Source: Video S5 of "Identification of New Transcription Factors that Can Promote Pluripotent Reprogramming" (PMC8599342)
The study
The authors compare open chromatin and gene expression in human urine cells and human embryonic stem cells (H1) to choose candidate transcription factors (TEAD2, TEAD4, ZIC3). They add each one to a standard episomal reprogramming mix (OCT4, SOX2, KLF4, SV40LT and the miR-302-367 cluster), test its effect on making induced pluripotent stem cells from urine cells, and examine the resulting lines.

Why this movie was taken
It is part of a test of whether the lines can form heart muscle cells in culture. One of five movies (H1, control UiPSCs, and the TEAD2, TEAD4 and ZIC3 lines), it shows the line made with added ZIC3 at day 15 of an albumin-free cardiac differentiation protocol (CHIR99021 from day 0 to day 1, IWP2 on day 3, maintenance medium from day 7) on a matrigel-coated dish. Single panel, transmitted light; no fluorescent marker is described, so colours report nothing specific. No clock or scale bar is printed; frame interval, playback speed and pixel size are not stated.

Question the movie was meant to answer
Do the cells in this day 15 culture show any movement of their own, and if so, where and with what pattern over time?

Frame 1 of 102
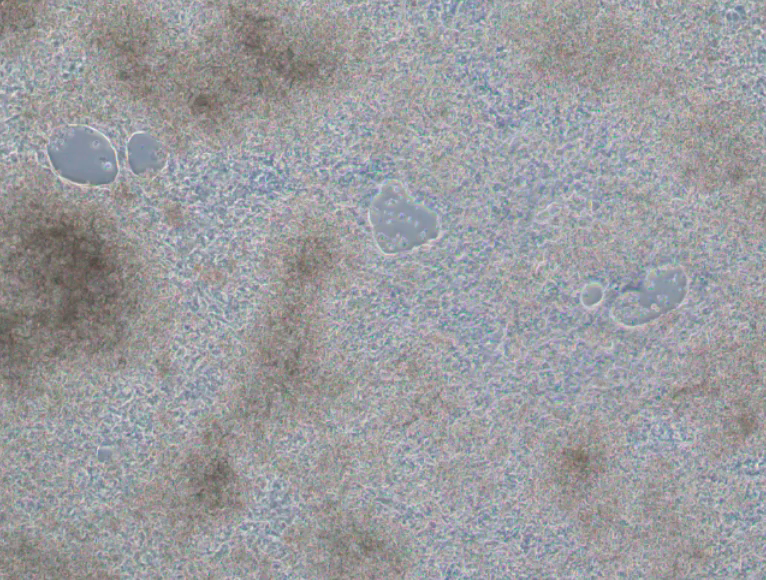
The culture is a dense sheet of cells grown from urine-cell iPSCs that were reprogrammed with added ZIC3, now at day 15 of cardiac differentiation. In this type of protocol, CHIR99021 inhibits GSK3 and raises WNT signalling, pushing pluripotent cells into mesoderm; IWP2 then blocks WNT secretion, letting mesoderm take the cardiac path. In other human pluripotent lines, beating usually starts within the second week. Each cardiomyocyte fires an action potential, calcium enters and triggers further release from internal stores, and sarcomeres shorten; gap junctions pass the excitation on, so coupled cells contract together. The movie tests whether these cells do this unprompted.

At this moment the cells form a confluent layer so crowded that single outlines are hard to trace. Darker, blurred patches are probably places where cells have piled up into thicker tissue that blocks more light. The sheet leaves a few cell-free openings with smooth, rounded margins, which suggest that neighbouring cells hold the edge under tension; small round bodies inside are probably loose cells or debris. Nothing here identifies cardiomyocytes, and one frame cannot show contraction. If the sheet beats, the opening margins should shift and recoil repeatedly, making them useful strain gauges.

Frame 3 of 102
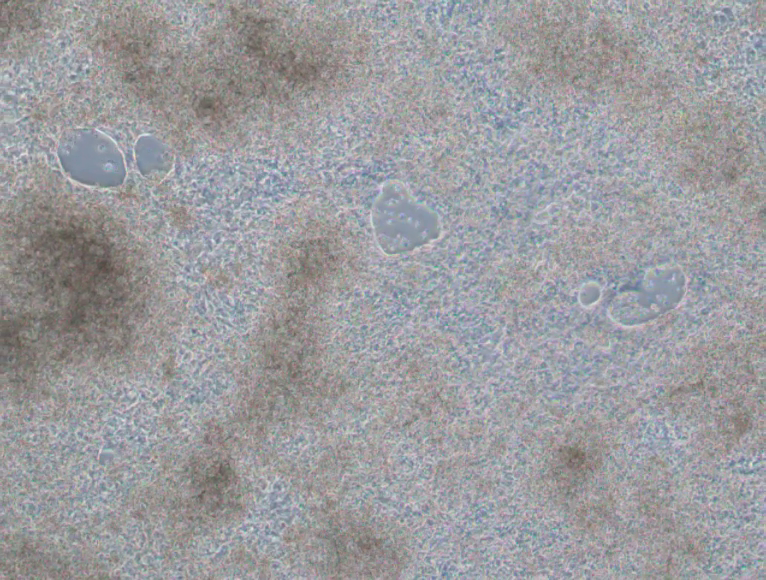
The sheet moves on its own, and it does so from both sides: tissue around the paired openings pulls toward the middle of the field, barely shifting at first and then moving abruptly, while thick tissue near the opposite edge moves inward by a similar amount. The paired openings travel together with little change in size, and the thick patches beside them follow. The central and far-side openings, lying between the two moving regions, shift only a little, the central one with the paired openings and the far-side ones the other way. The small gap well below the paired openings stays almost still. Opposite movements within one field argue against a bump of the dish or stage, which would move everything equally.

The sudden start fits the onset of a contraction, with coupled cardiomyocytes probably shortening between the two edges and dragging their neighbours in through cell-cell junctions; crawling would be unlikely to move so much tissue together this abruptly. However, one stroke could also be recoil after a pull from beyond the field. A return and repeat would establish beating.

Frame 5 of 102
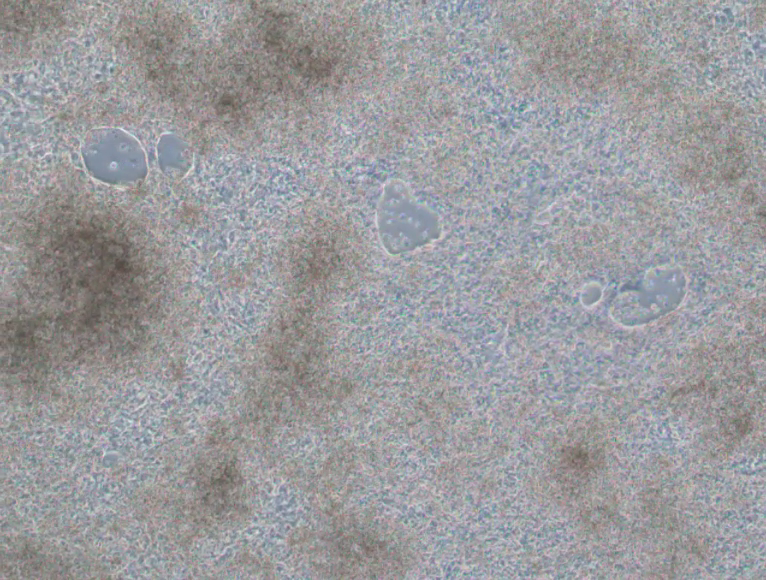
The two sides now fall out of step: the coupled tissue around the paired openings keeps moving toward the centre, covering more ground in the second step than in the first, while tissue near the opposite edge reaches its inward limit in the first step and begins to slip back in the second. The thick patch above the paired openings travels about as far as they do, and the one below somewhat less. Displacement then fades across the sheet. The central opening narrows because its near margin is carried inward while its far margin hardly moves, and the far-side openings drift back toward where they began. The small gap below, nearly motionless before, is now drawn a little toward the centre.

The belt between the paired and central openings shortens most, by roughly 9% of its starting length, while tissue nearer the edge shortens only about 3%. That favours active shortening by cardiomyocytes in the belt, though compression between two opposing pulls would look similar. The far edge peaking first suggests that contraction is staggered across the sheet. The near side shows no recoil yet, so this is still one stroke, and beating remains unproven.

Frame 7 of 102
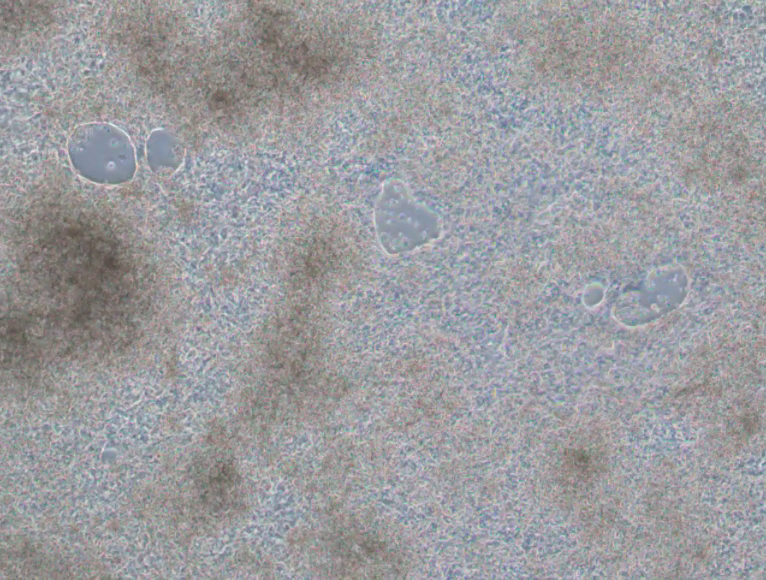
The inward pull has reversed on both sides at once: tissue around the paired openings springs back away from the centre, mostly in the first step, and recovers about a third of its inward travel, while tissue near the far edge snaps outward to slightly beyond where it began. The thick patches beside the paired openings go back too, and the small gap below follows weakly. The central opening widens slightly as its near margin moves outward while its far margin barely shifts. The belt between the paired and central openings lengthens but stays clearly shorter than at rest.

This out-and-back movement favours contraction and relaxation over stage drift or crawling, and simultaneous release toward both edges is what relaxing tissue between them would produce. Cardiomyocytes are probably clearing calcium into internal stores (via SERCA) and out through the sodium–calcium exchanger, so sarcomeres release and stretched tissue recoils. In other human iPSC-cardiomyocyte sheets, relaxation also has a fast and a slow phase (PMC7511828). Active pulling by cells beyond the field is not excluded. Repetition is still needed to establish a rhythm.

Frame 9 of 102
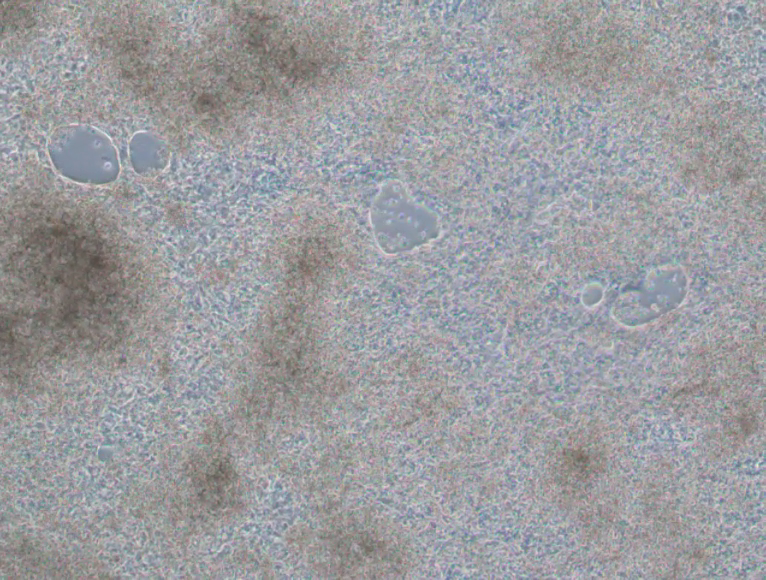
The tissue around the paired openings keeps moving outward, creeping in the first step and then surging in the second, and ends within a small distance of its starting position. The thick patches above and below travel with it. The central opening's near margin goes back while its far margin moves much less, and the small gap below follows weakly. The far side has little left to recover, and the belt between the paired and central openings regains its resting length. The sheet is therefore completing relaxation, not being stretched beyond rest.

A round body inside the larger paired opening lags well behind the moving margin, so it is probably loose or resting on the dish. That is further evidence that the cell layer moves relative to its surroundings, rather than the whole dish shifting.

The late acceleration is odd for passive recoil, which usually slows as tension dissipates. Tissue at the near edge leads the return and is slightly lengthened, by 1–2%, so cells within that strip are not shortening. A pull from beyond the field, or sudden release of cardiomyocytes that were still holding the belt short, could each explain the surge. A full repeat is still missing.

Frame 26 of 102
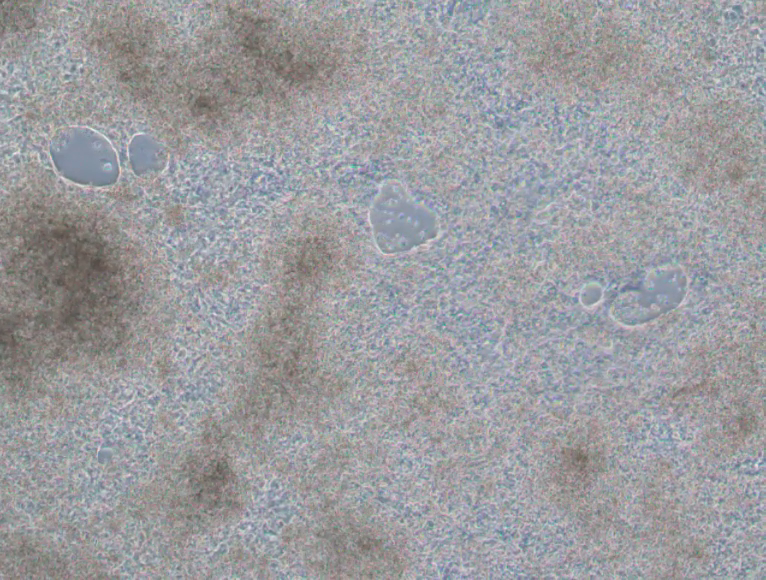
The sheet is beating: since frame 9 the tissue around the paired openings has gone in toward the centre and back out twice, furthest in near frames 14 and 21, and it ends close to where it stood at rest. These cycles supply the missing repeat, and their spacing of about eight frames matches the first stroke, though the rate in seconds is unknown. Spontaneous, coordinated beating indicates that this ZIC3-derived culture contains functional cardiomyocytes, probably driven by pacemaker-like cells and coupled through gap junctions.

The latest inward stroke takes about three frames and the return about five, so inward shortening followed by slower relaxation is the simpler reading. On every beat, thick tissue near the far edge also moves inward, by up to about three-tenths of the paired openings' travel, and reaches its limit one to two frames before they do. The far-side openings hardly move because they lie near the point where the two pulls balance. The return again ends in a surge, so a pull from beyond the near edge remains possible. Loose bodies inside the larger opening lag well behind its margin, again excluding movement of the whole dish. The openings and thick patches keep their form, showing no lasting remodelling.

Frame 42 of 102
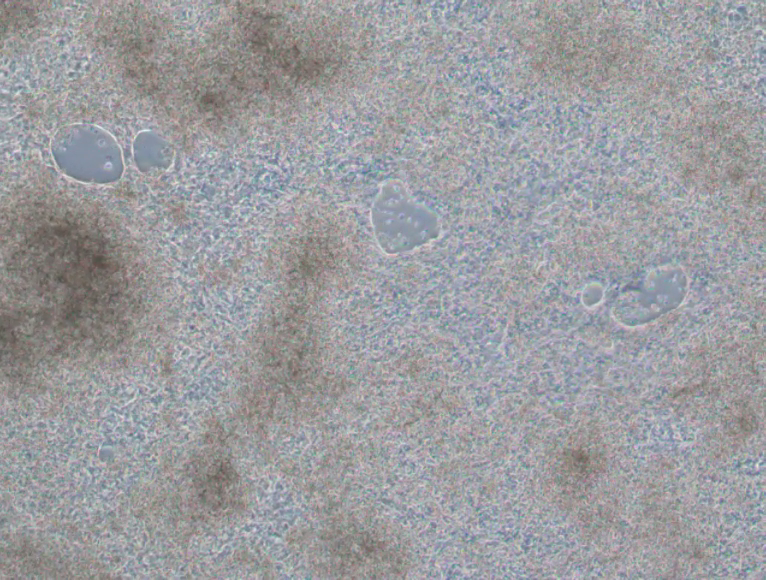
The culture keeps beating with little change: two more beats pass, furthest in near frames 30 and 38. Thick patches and opening margins keep their form, so coupled cardiomyocytes are contracting repeatedly without visibly tearing or remodelling the sheet. The largest motion remains around the paired openings, and tissue near the far edge again moves inward first.

In the latest beat the tissue jumps inward mostly in one step, holds briefly, falls back, creeps outward and then surges toward its resting position. The larger opening narrows slightly on the inward jump and widens on the outward surge, because its near margin leads. Tissue around and beyond that opening shortens on the inward stroke but is slightly lengthened during the surge, so cells there are not contracting as it returns. A pull from cells beyond the near edge, elastic recoil, or late release of the shortened belt between the paired and central openings could produce the surge; without calcium or voltage signals, these cannot be separated. The surge does not carry tissue beyond its resting position, which favours relaxation over a second inward or outward beat.

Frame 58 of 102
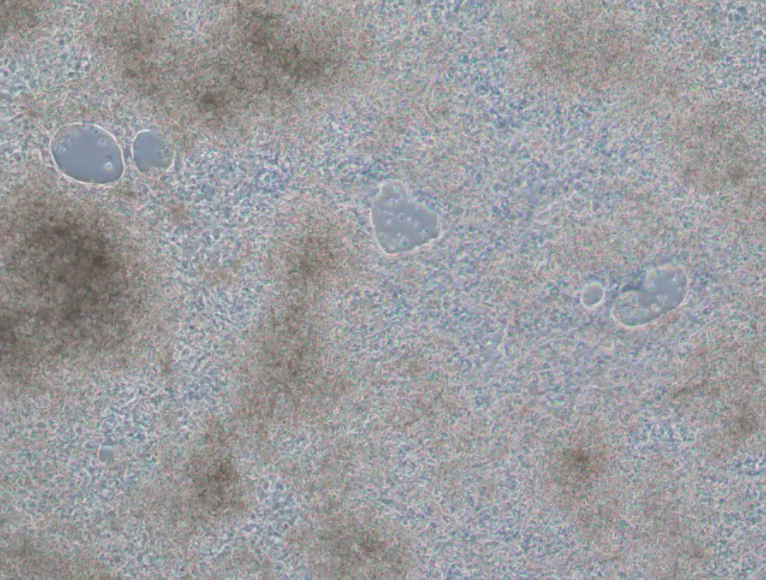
The sheet keeps beating without visible change in its structure or cycle length, with two more beats furthest in near frames 46 and 55. The tissue around the paired openings stands in almost the same place at frames 42, 50 and 58, part-way through the final outward surge each time, consistent with a stable pacemaker source. Movement remains strongest there, while the middle of the field stays nearly still and tissue near the far edge counter-moves on each beat. A loose body inside the larger opening moves only a little.

In the first of these beats the return slows after frame 47 and then surges, as at frame 42. In the second, tissue moves inward over three steps, the last the largest, holds briefly, then returns in growing steps with no clear pause. Because the beat is not a whole number of frames long, each one is caught at different moments, and that probably explains the difference; the beats need not vary in shape. The larger opening is still narrowest at the inward end and wider when displaced outward. The accelerating return therefore recurs, but whether tissue beyond the near edge pulls or simply recoils remains open.

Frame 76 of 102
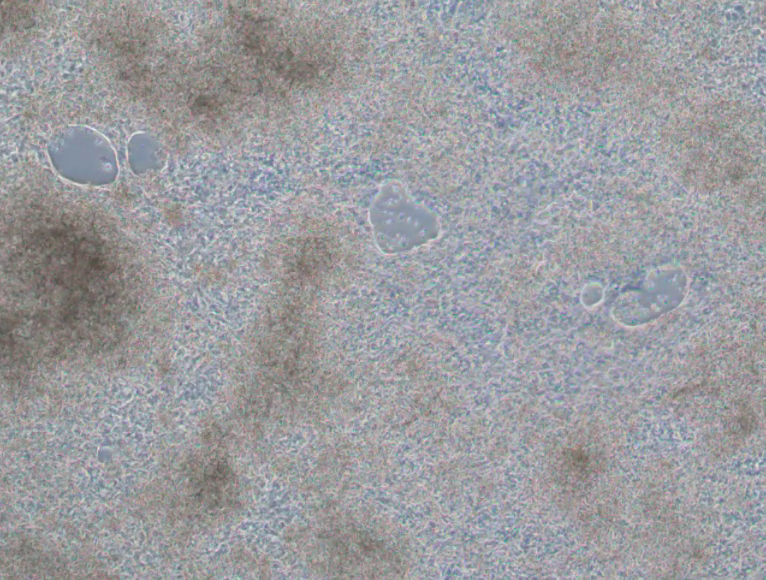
The culture is still beating with no lasting change, with two more beats furthest in near frames 63 and 71: openings and thick patches look as they did at frame 58, so repeated contraction is neither tearing nor visibly compacting the sheet. The tissue is at rest at frames 59, 67 and 76, intervals of eight and nine frames, as expected for a steady beat lasting a little more than eight frames.

Tissue moves inward over about three steps, fastest in the middle, then returns with a quick start, a slower stretch and an outward surge, as in frames 7–9 and 42. The larger opening's near margin slightly leads in both directions, so the opening is squeezed on the way in and widened on the way out. That shows tissue around it shortening during contraction and lengthening late in relaxation; it does not make the near edge the driver, because the strongest shortening lies between the paired and central openings and the far edge moves inward first.

Bodies inside that opening move only about a sixth as far as its margin, suggesting that the sheet is only loosely held to the matrigel here, unless the bodies float.

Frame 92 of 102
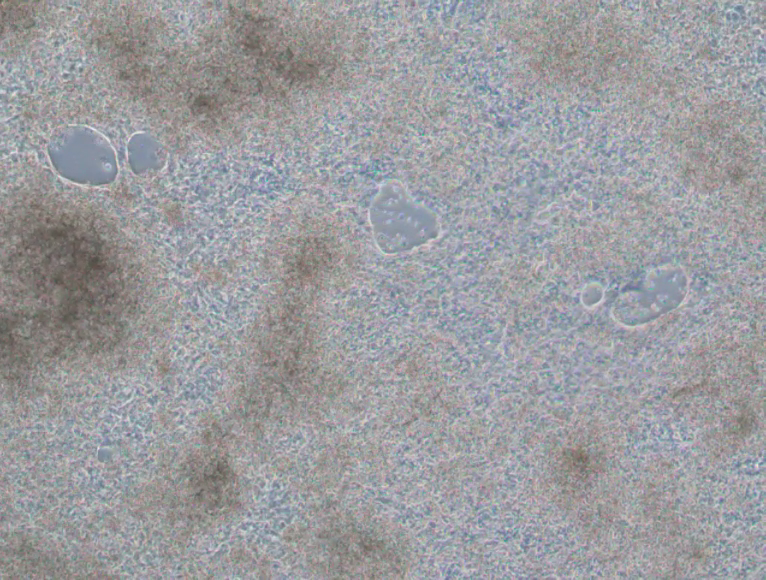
The culture keeps beating, with no lasting change in the sheet and two more beats furthest in near frames 79 and 87. The paired openings return to almost the same place at frames 76, 84 and 92, so the beat remains a little over eight frames long, consistent with a stable pacemaker source. Thick patches and opening margins keep their form. Tissue near the far edge again moves inward ahead of the paired openings on each beat, while the far-side openings, between the two pulls, hardly move.

The paired openings move inward over three steps, the last much the largest, then return with a quick start, a slow stretch and an outward surge. The two-part return therefore recurs from beat to beat, and uneven sampling cannot be its sole cause. The larger opening again narrows on the inward stroke and widens slightly during the surge, because its near margin leads both ways. The fast and then slow return resembles the two relaxation phases reported in other human iPSC-cardiomyocyte sheets (PMC7511828); the final surge could be elastic recoil or a pull from beyond the near edge. Bodies inside the opening again lag far behind its margin, consistent with the sheet sliding over weakly attached ground.

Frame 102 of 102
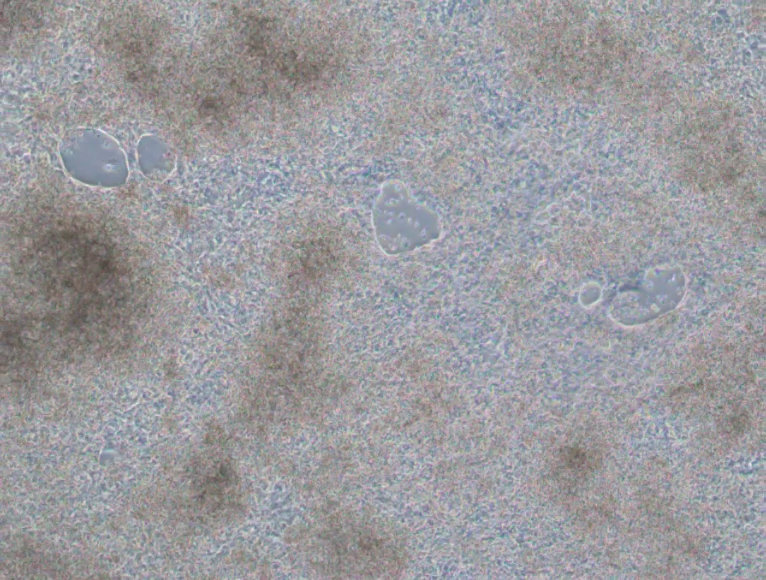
The coupled cardiomyocytes complete another beat, furthest in near frame 96, and the movie ends partway into the next. The tissue around the paired openings moves inward quickly, falls back, creeps and then surges outward, reaching rest again eight frames after frame 92. By frame 102 it has moved inward again, almost to where it stood at the same point of the previous beat, so pacing remains steady to the end.

As this last inward stroke begins, tissue near the far edge has already moved about as far toward the centre as the paired openings have, and the far-side openings and a nearby thick patch shift slightly the same way as it does, as in frame 3. Tissue therefore converges from both sides, as on every beat, favouring active shortening between them. The lead of the near edge in the outward surge still allows a pull from beyond the field.

The culture thus beats spontaneously and regularly, most strongly around the paired openings, supporting functional cardiomyocytes in this ZIC3 line. Pacemaker site, true rate and cardiomyocyte fraction remain unknown, and this movie alone cannot show that ZIC3 improved differentiation.

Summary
ZIC3-line cells form a dense, coupled sheet at day 15 that beats spontaneously throughout the movie. The motion fits cardiomyocytes in which action potentials raise calcium, sarcomeres shorten, and gap junctions and adhesions spread excitation and force; none of these molecules is imaged.

The first stroke carries tissue around the paired openings inward through frame 5, and recoil is visible by frame 7. There are twelve inward excursions, peaking near frames 5, 14, 21, 30, 38, 46, 55, 63, 71, 79, 87 and 96, with another stroke starting by frame 102. The beat lasts about 8.2 frames, which explains rest intervals of either eight or nine. Overlaid, the beats follow one common course: a fast inward stroke, a quick partial return, a slow stretch, a final outward surge and a short rest. Tissue near the far edge moves inward too, by up to about three-tenths of the paired openings' travel, and peaks one to two frames earlier. Between the two sides, the far-side openings hardly move. The belt between the paired and central openings shortens most, by roughly 9%. The openings and thick patches keep their form, so beating neither tears nor visibly remodels the sheet.

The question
Yes: the cells move on their own, repeatedly and regularly. Movement is strongest around the paired openings and adjoining thick patches, weaker and opposite in direction near the far edge, and small at the central and far-side openings, where the pulls balance. Frames 1–7 show the first stroke and its reversal, frames 26 and 76 show returns close to the starting position, and no beat drops out. Opposed displacement and lagging loose bodies exclude simple stage movement.

The movie answers the question clearly for presence, place and rhythm. It only partly resolves which cells shorten actively, and gives no rate in seconds. The H1 and control UiPSC movies also show regular beating, with smaller displacements, but frame interval and magnification are not stated and each shows one field. This movie therefore cannot establish cardiomyocyte purity or a ZIC3 benefit.

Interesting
First, on every beat the far edge moves inward ahead of the paired openings, then snaps back slightly past rest while they are still displaced. Contraction is probably staggered across the sheet, starting on the far side, though differences in stiffness or anchoring could also delay the near side. Confidence in the order of movement is high, in its cause moderate to low; fast calcium or voltage imaging with motion tracking would separate these.

Second, the outward surge late in the return recurs on every beat, so it is not a sampling accident. Near-edge tissue is slightly lengthened during it, which argues against shortening within that strip; a pull from beyond the field, elastic recoil or late release of the belt remain possible. Other human iPSC-cardiomyocyte sheets show fast and slow relaxation phases (PMC7511828), but the late acceleration is a further feature. Faster, wider imaging, and blebbistatin with voltage recording, would show whether a separate excitation precedes the surge.

Third, the openings slide past lagging bodies and return almost unchanged, so the sheet is probably elastic and weakly anchored there. The stillness of the far-side openings does not by itself mean firm attachment or few cardiomyocytes, because they lie between opposing pulls and the tissue around them also shortens, by about 3%. Confidence is moderate for sliding, low for the cause. Traction-force microscopy followed by cardiac troponin T and vinculin staining of the same field would test it.

